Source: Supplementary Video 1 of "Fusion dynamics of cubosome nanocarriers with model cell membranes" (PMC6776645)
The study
The authors use total internal reflection fluorescence (TIRF) microscopy in a microfluidic channel to watch individual cubosomes, lipid nanoparticles with a cubic internal structure and a mean size of about 200 nm, near lipid bilayers under flow. They vary the lipids of the particles and the bilayer, and the surrounding medium.

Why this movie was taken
It is the uncharged case. Monoolein (MO) cubosomes, stabilised with F127, are introduced over a supported bilayer of DOPC on glass, in water. There are no cells. The cubosomes carry a hydrophobic fluorescent dye (the standard preparation uses octadecyl rhodamine, R18). TIRF mainly lights the thin layer next to the glass. There is one panel; the colours appear to be a false-colour intensity scale, dark purple low and green brighter (inferred from the frames). Flow was 50 µL/min. Playback is 4x real speed; no clock or scale bar is visible in the frames supplied. The main text also cites this video number for bilayer formation, but the supplementary caption names cubosomes on DOPC.

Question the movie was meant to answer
What happens to the fluorescence at the bilayer, where and over what time, when dye-loaded cubosomes are flowed over it?

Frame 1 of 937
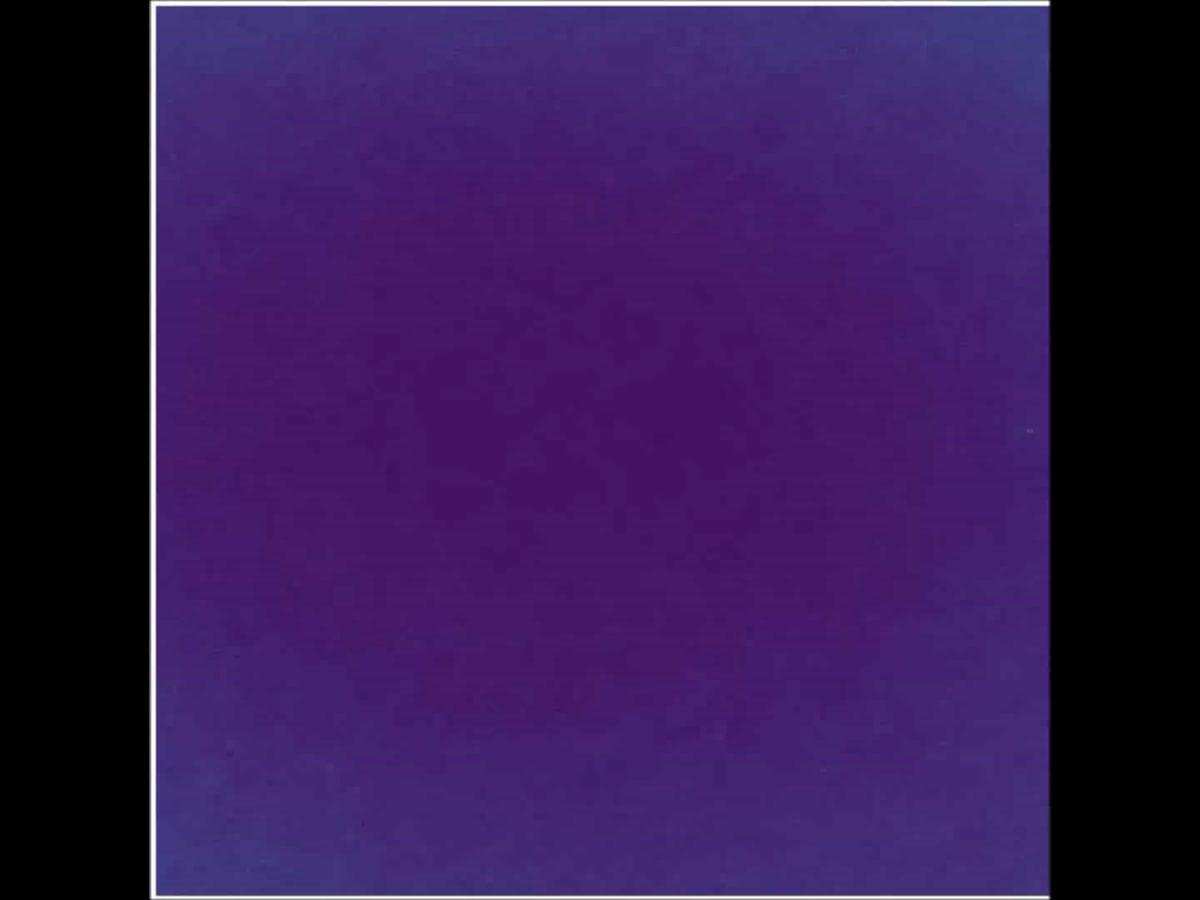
The system is a fluid DOPC bilayer, about 4 nm thick, resting on glass with a thin water film beneath it, and soon to meet monoolein cubosomes carried over it by flow. Each cubosome is a single monoolein bilayer folded into a cubic lattice threaded by water channels, with F127 coating the outside and keeping particles from clumping. The DOPC is zwitterionic and monoolein uncharged, so no net electrostatic attraction should draw them together; contact would depend on hydration, van der Waals and hydrophobic forces, and on how well the F127 corona shields the particle. The reporter is a hydrophobic dye, probably R18, which stays in lipid. A particle that only docks should remain a compact spot, whereas one that fuses or exchanges lipid should pass dye into the bilayer, where it can spread sideways.

At present the bilayer is essentially unlabelled: signal is low, with no clear bound particles and no spreading patches, only a doubtful speck near one margin. The slightly brighter periphery is smooth and probably reflects uneven illumination or background rather than dye uptake. Few or no cubosomes have therefore delivered detectable dye, although an undyed bilayer is invisible here, so its continuity cannot be judged.

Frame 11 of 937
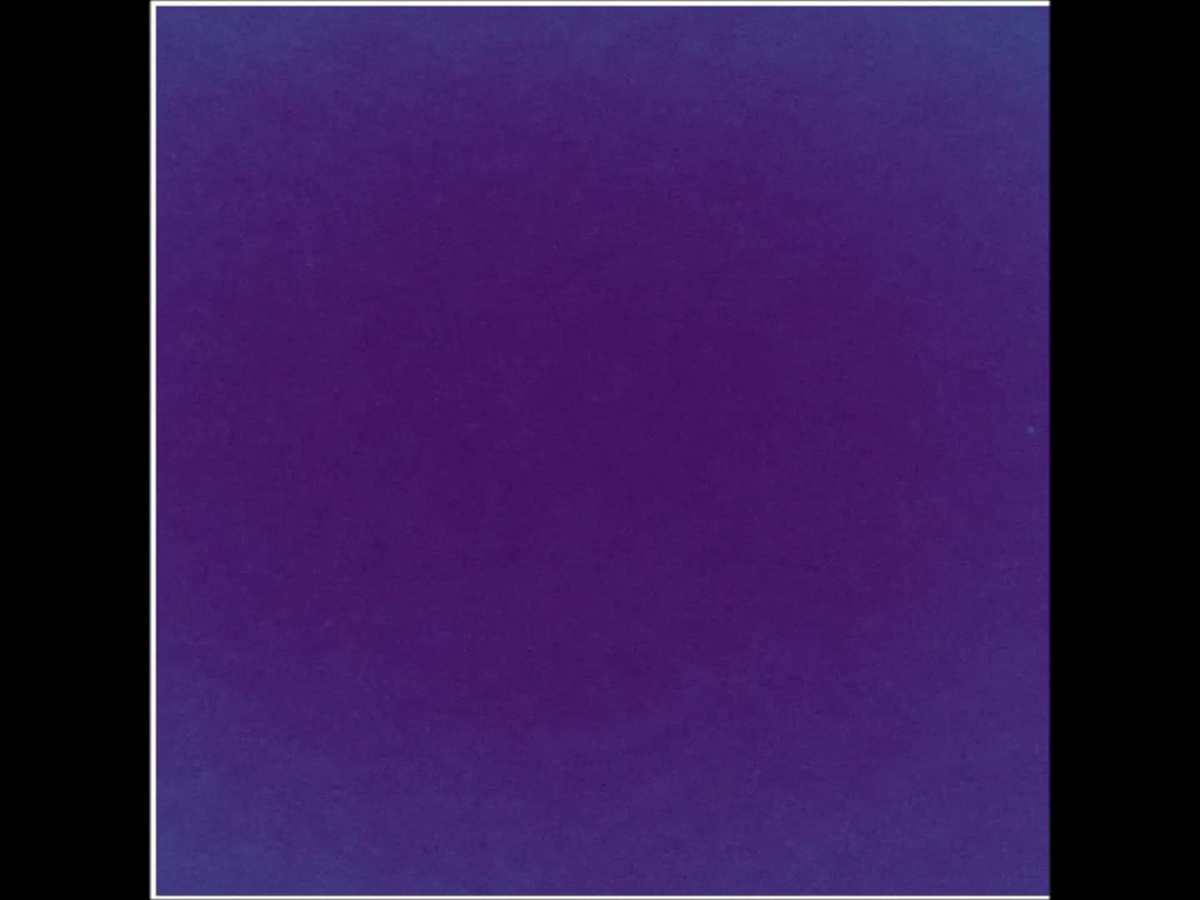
The bilayer stays essentially undyed over this short interval: no new compact spots appear and no patch of dye spreads, so no cubosome delivers detectable dye here. Slight changes in texture are no larger than the flicker between neighbouring frames, and the smooth, brighter periphery keeps its shape, as expected of uneven illumination or background rather than dye uptake.

The speck near one margin, which I called doubtful, now looks real, because it holds the same position throughout despite the flow. It shows no halo, so if it is a particle, it is held in place and is not visibly passing dye into the DOPC. It could equally be residue on the glass or a camera artefact, and one spot says nothing about how cubosomes generally behave. Probably the particles have not yet reached this area in number, or they pass above the thin lit layer without binding; these frames cannot separate the two.

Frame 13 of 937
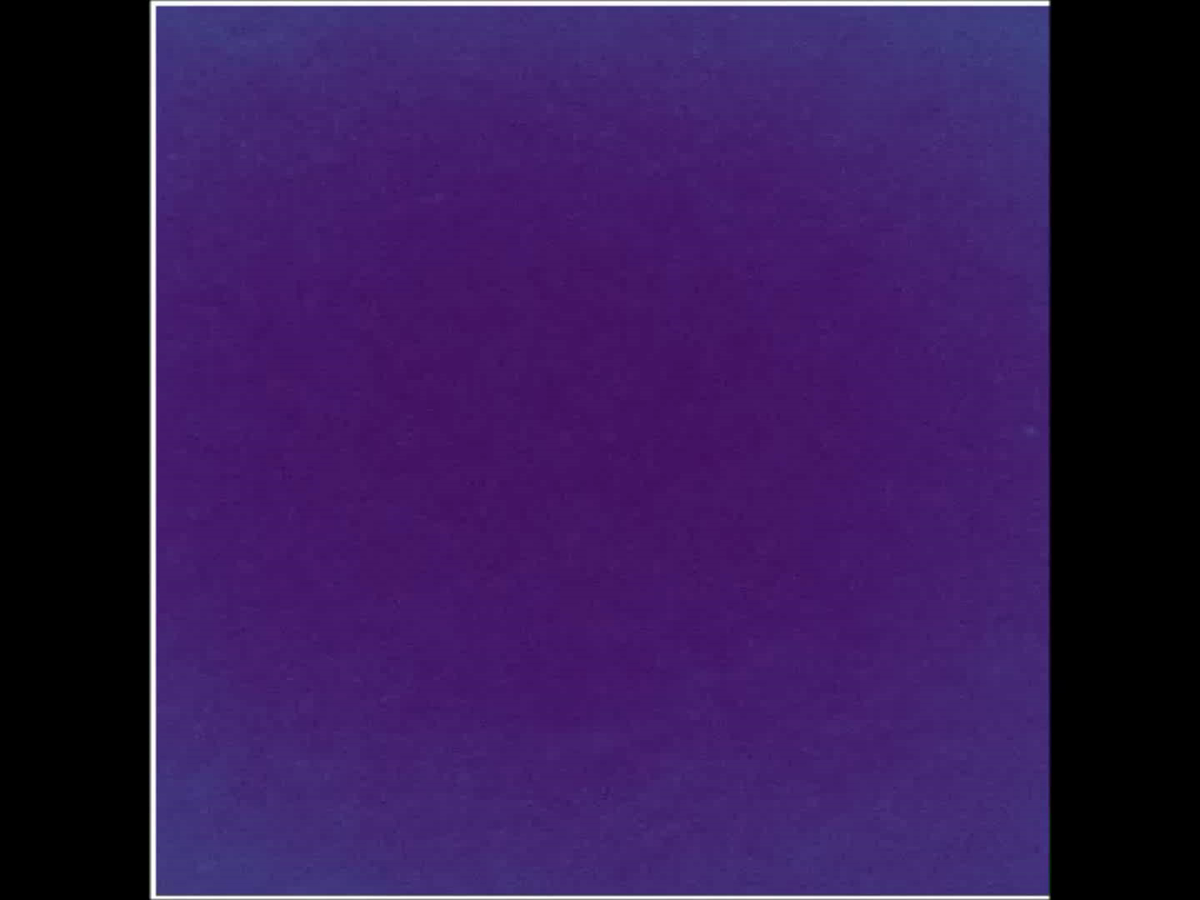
The DOPC bilayer has not visibly changed over these two frames: no cubosome settles on it as a new compact spot, and no dye spreads through it. The fine mottling differs from frame to frame without persisting anywhere, so it is noise rather than particles arriving and leaving. The lone speck near the margin keeps its position but looks a little fainter and softer; with no growing halo around it, this is no evidence that dye is passing into the bilayer.

The interval is too short to show that uncharged cubosomes fail to bind. It says only that dye delivery here is still below detection, probably because few particles have yet come within reach of the surface.

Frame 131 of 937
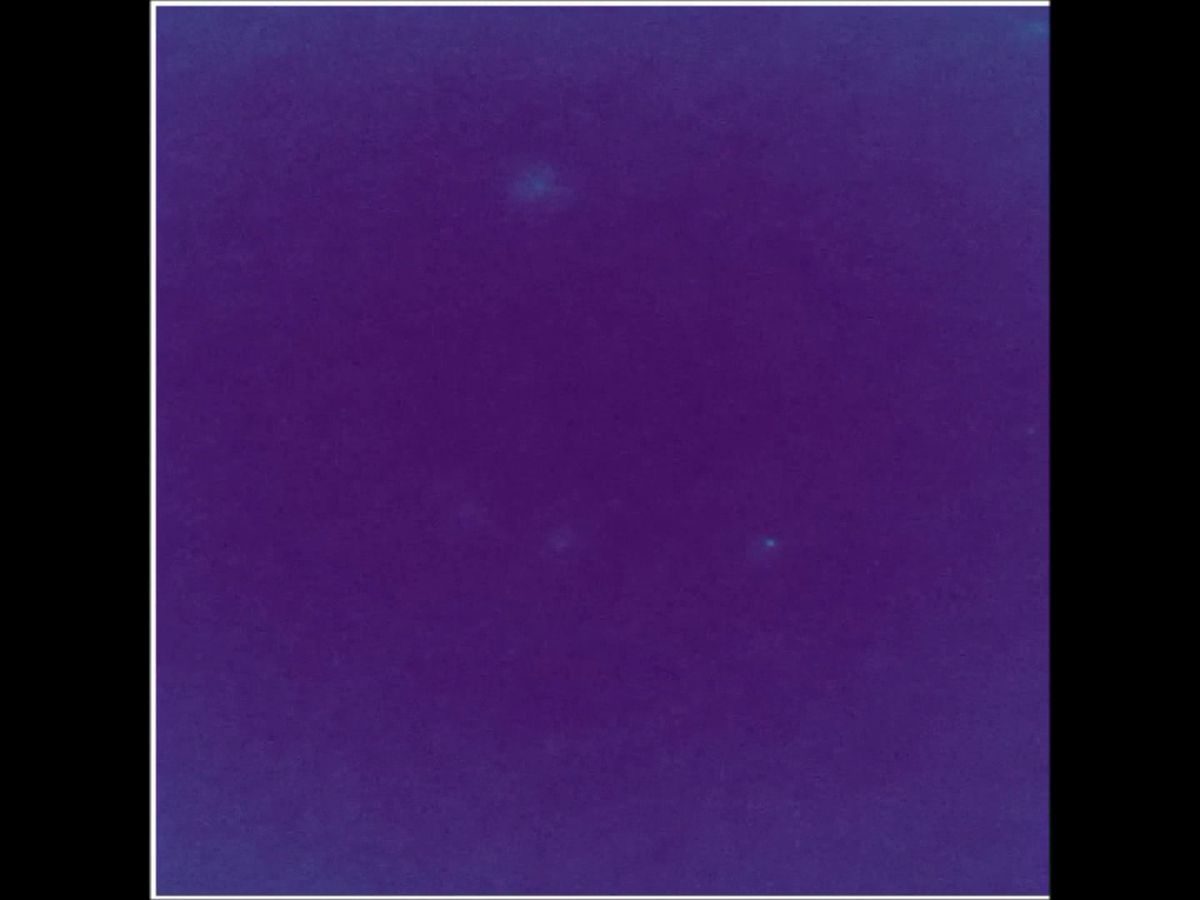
Cubosomes are now reaching the DOPC bilayer, and they meet different fates. One bound early in this interval as a compact spot and has stayed exactly in place against the flow, so it is anchored. Its core dims slowly while a faint halo around it roughly doubles, which supports slow leakage of dye into the bilayer; light scattered from the core should have faded with it. A second compact particle, near the right margin, dims in place and gains no halo.

Later, a much faster event occurs above centre: where nothing was visible one image earlier, a bright core with a halo appears, then the core collapses while the halo widens around a fixed centre into the broad patch now seen. The total signal of that patch hardly changes as it spreads, as expected of dye already in the DOPC and diffusing sideways. Two fainter patches nearer the middle begin as weak, smaller marks and broaden in the same way. Fusion would explain this, as would dye transfer through a contact without full lipid mixing.

So absence of net charge does not prevent binding, and arrival was probably limiting earlier.

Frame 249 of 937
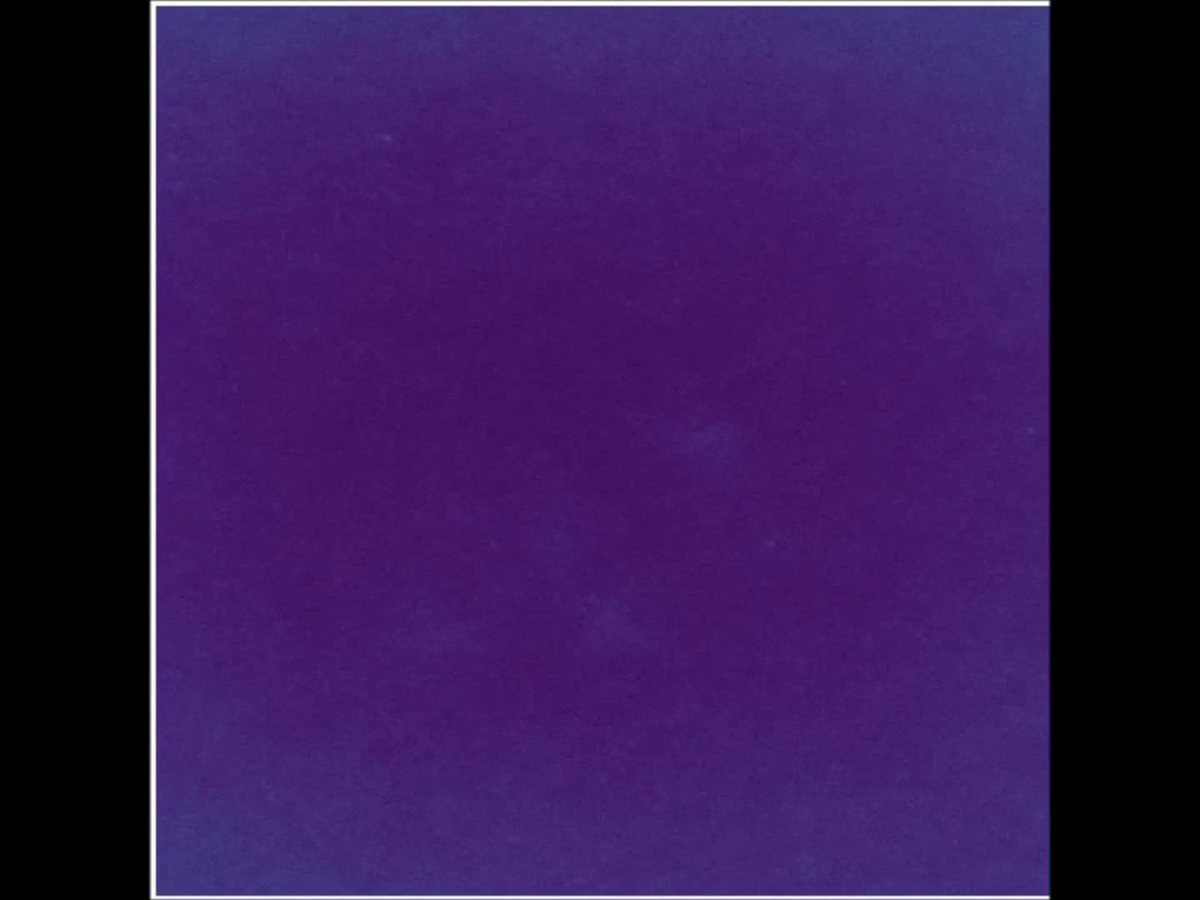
Cubosomes are delivering dye to the DOPC bilayer in separate bursts, and the bilayer then dilutes each burst by lateral diffusion. Two new arrivals, one right of centre and one below it, start as bright cores with small halos, then lose their cores and widen into faint patches by the current frame. Another patch, farther to the left, follows the same course slightly earlier, and the broad patch from the previous frame has thinned into the background. Their centres barely move despite the flow, so the dye is in the bilayer rather than in particles glowing above it. The spreading also shows that the bilayer is fluid and continuous, at least locally.

The rapid appearance of a wide, bright core suggests that most of the dye leaves at once, probably through fusion, though dye alone cannot prove that monoolein mixes too.

Other particles release nothing visible. The anchored particle loses about three quarters of its core brightness while its weak halo fades much less, so slow leakage probably continues. A newer one toward the upper left wanders over the bilayer in short steps before it settles, then dims there without a halo. A third, near the centre, fades within a few images of landing and leaves no patch, probably by detaching or bleaching.

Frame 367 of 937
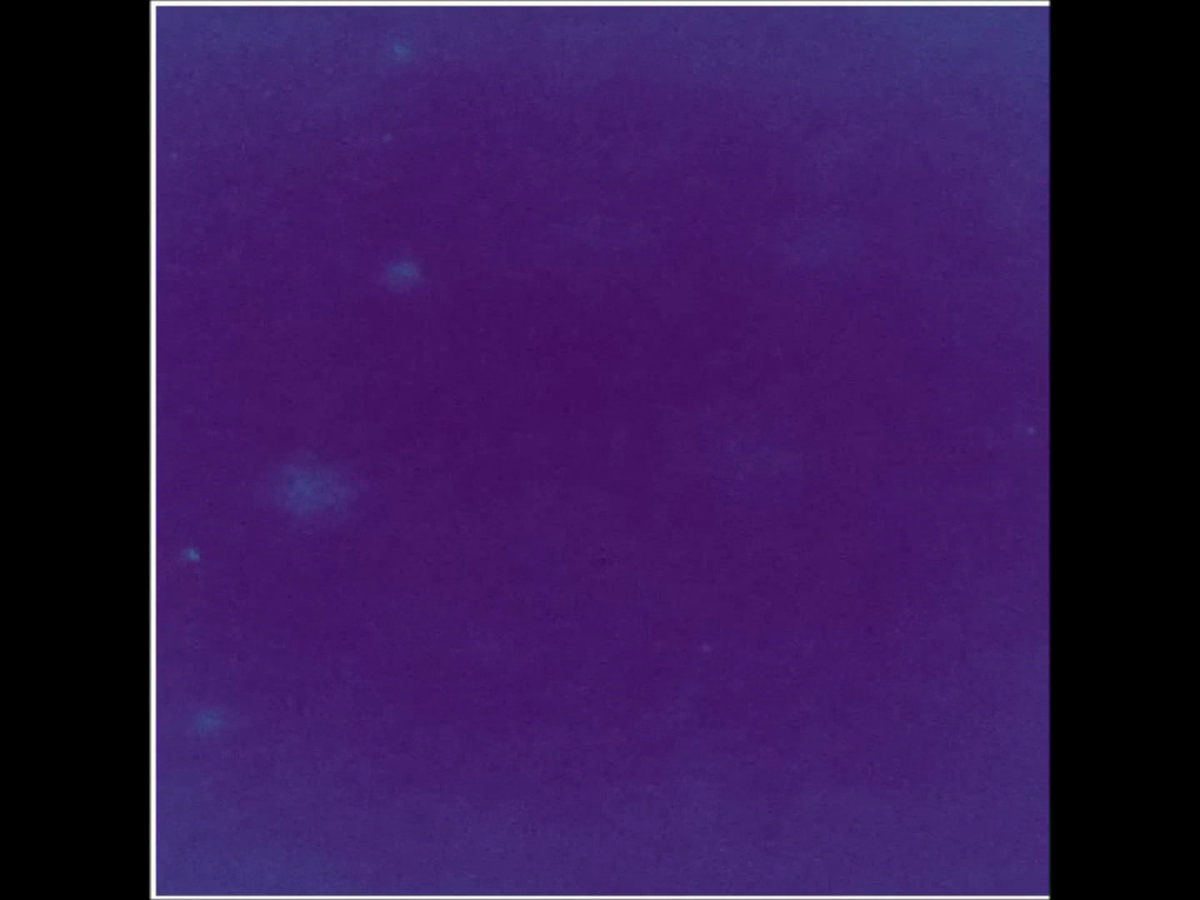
Cubosomes are now transferring dye to the DOPC more often, and two releases show what happens just before. At left, a bright compact particle lands, shifts over a short distance for a few images, then turns into an intense core with a halo between one image and the next, with several times more total signal. From then on the centre is fixed and the halo widens. Its peak drops steeply first and then slowly, while the total stays within about a tenth, so diffusion across a fluid sheet, not bleaching, accounts for most of the fading. Right of centre, another particle holds its place while dimming, creeps sideways, then releases about fifteen times the signal it last showed. The jump fits relief of self-quenching as crowded dye disperses, as R18 is known to show [PMC10220649]; the stronger evanescent field at the bilayer would add to it.

Patches elsewhere fade similarly. The bilayer gains no obvious overall glow, so the dye is probably diluted below detection.

A faint compact spot in the lower half instead stays in place without a halo, as does the particle at upper left. Docking alone therefore need not trigger rapid transfer; F127 shielding may hold some particles back.

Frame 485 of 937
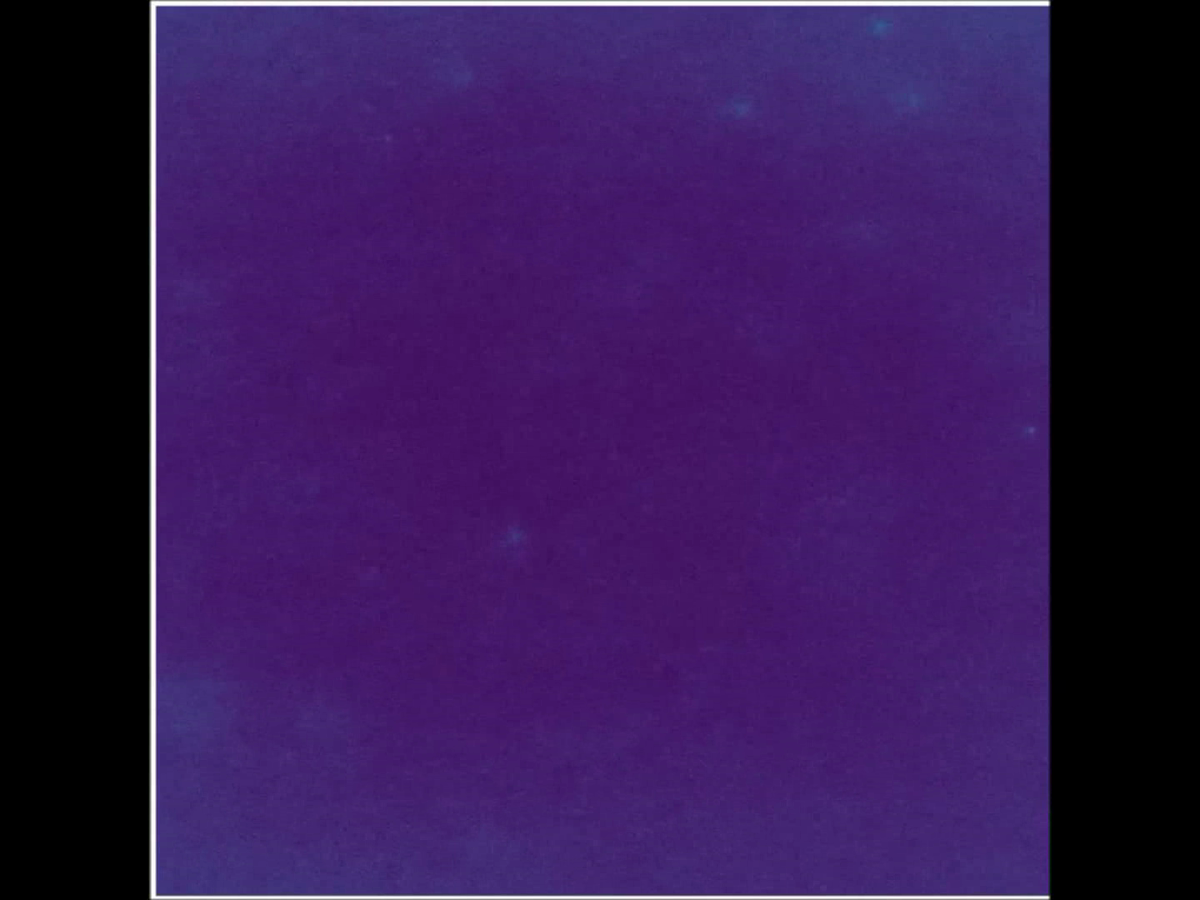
Cubosomes keep releasing dye into the DOPC at scattered sites, and a previous release does not prevent another close by. Right of centre, one particle gives an intense core that fades into a patch just as a second releases beside it; the two dye pools then widen, merge and thin almost to background. The merging supports a shared fluid bilayer between the sites, rather than separate lipid deposits.

Two particles also show the order of events: one near the left edge, and later one above centre, are first compact and then soft patches at nearly the same place. At each, total signal rises abruptly, roughly threefold or more at the left edge and more than sixfold above centre, and only afterwards does the peak fall as the patch spreads. Dilution of self-quenched R18 would do this, although movement deeper into the evanescent field could contribute.

The small spots at upper left and the right margin persist without halos, while the lower-half spot I described as staying in place has largely faded without leaving a patch; detachment or bleaching would fit.

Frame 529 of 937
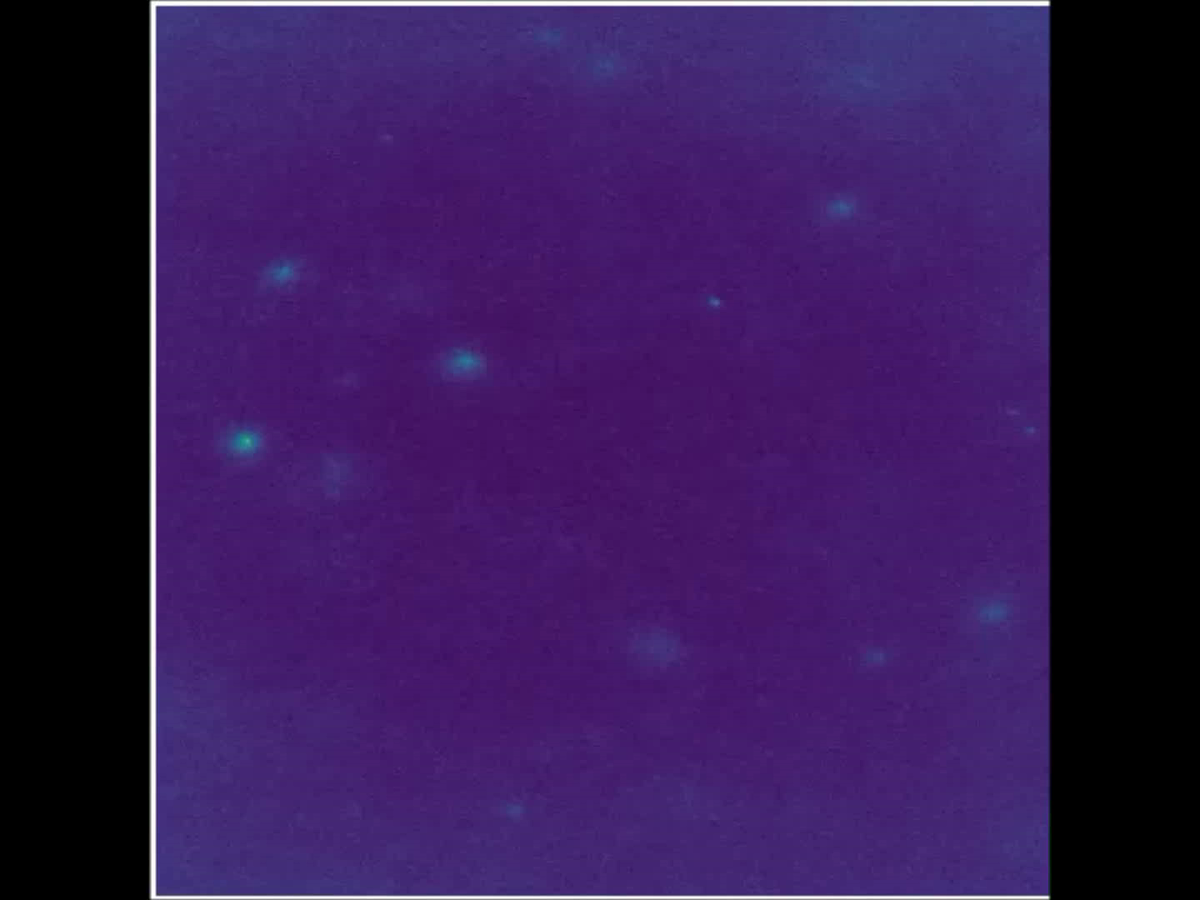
Cubosomes are now releasing dye into the DOPC faster than each pool can disperse, so several releases of different ages coexist; releases per frame have risen by roughly half or more since the previous interval. Below centre, a dim compact spot shifts slightly, then becomes a much brighter core with a halo almost at once, and fades slowly into a wide, weak patch. That sequence separates a fast release from slow lateral diffusion, which a patch at left shows as it widens around a fixed centre. The rise in both peak and width, with a several-fold gain in total signal, strengthens the case for dequenching of crowded dye, although sinking deeper into the evanescent field would also add signal.

Left of centre, a compact spot is followed by a spreading release slightly displaced from it, so the particle may have shifted before fusing, or a second one arrived. By contrast, a particle right of centre holds its place without a halo, so docking does not always lead to prompt release, probably depending on F127 coverage or contact geometry. The bilayer still gains no obvious overall glow.

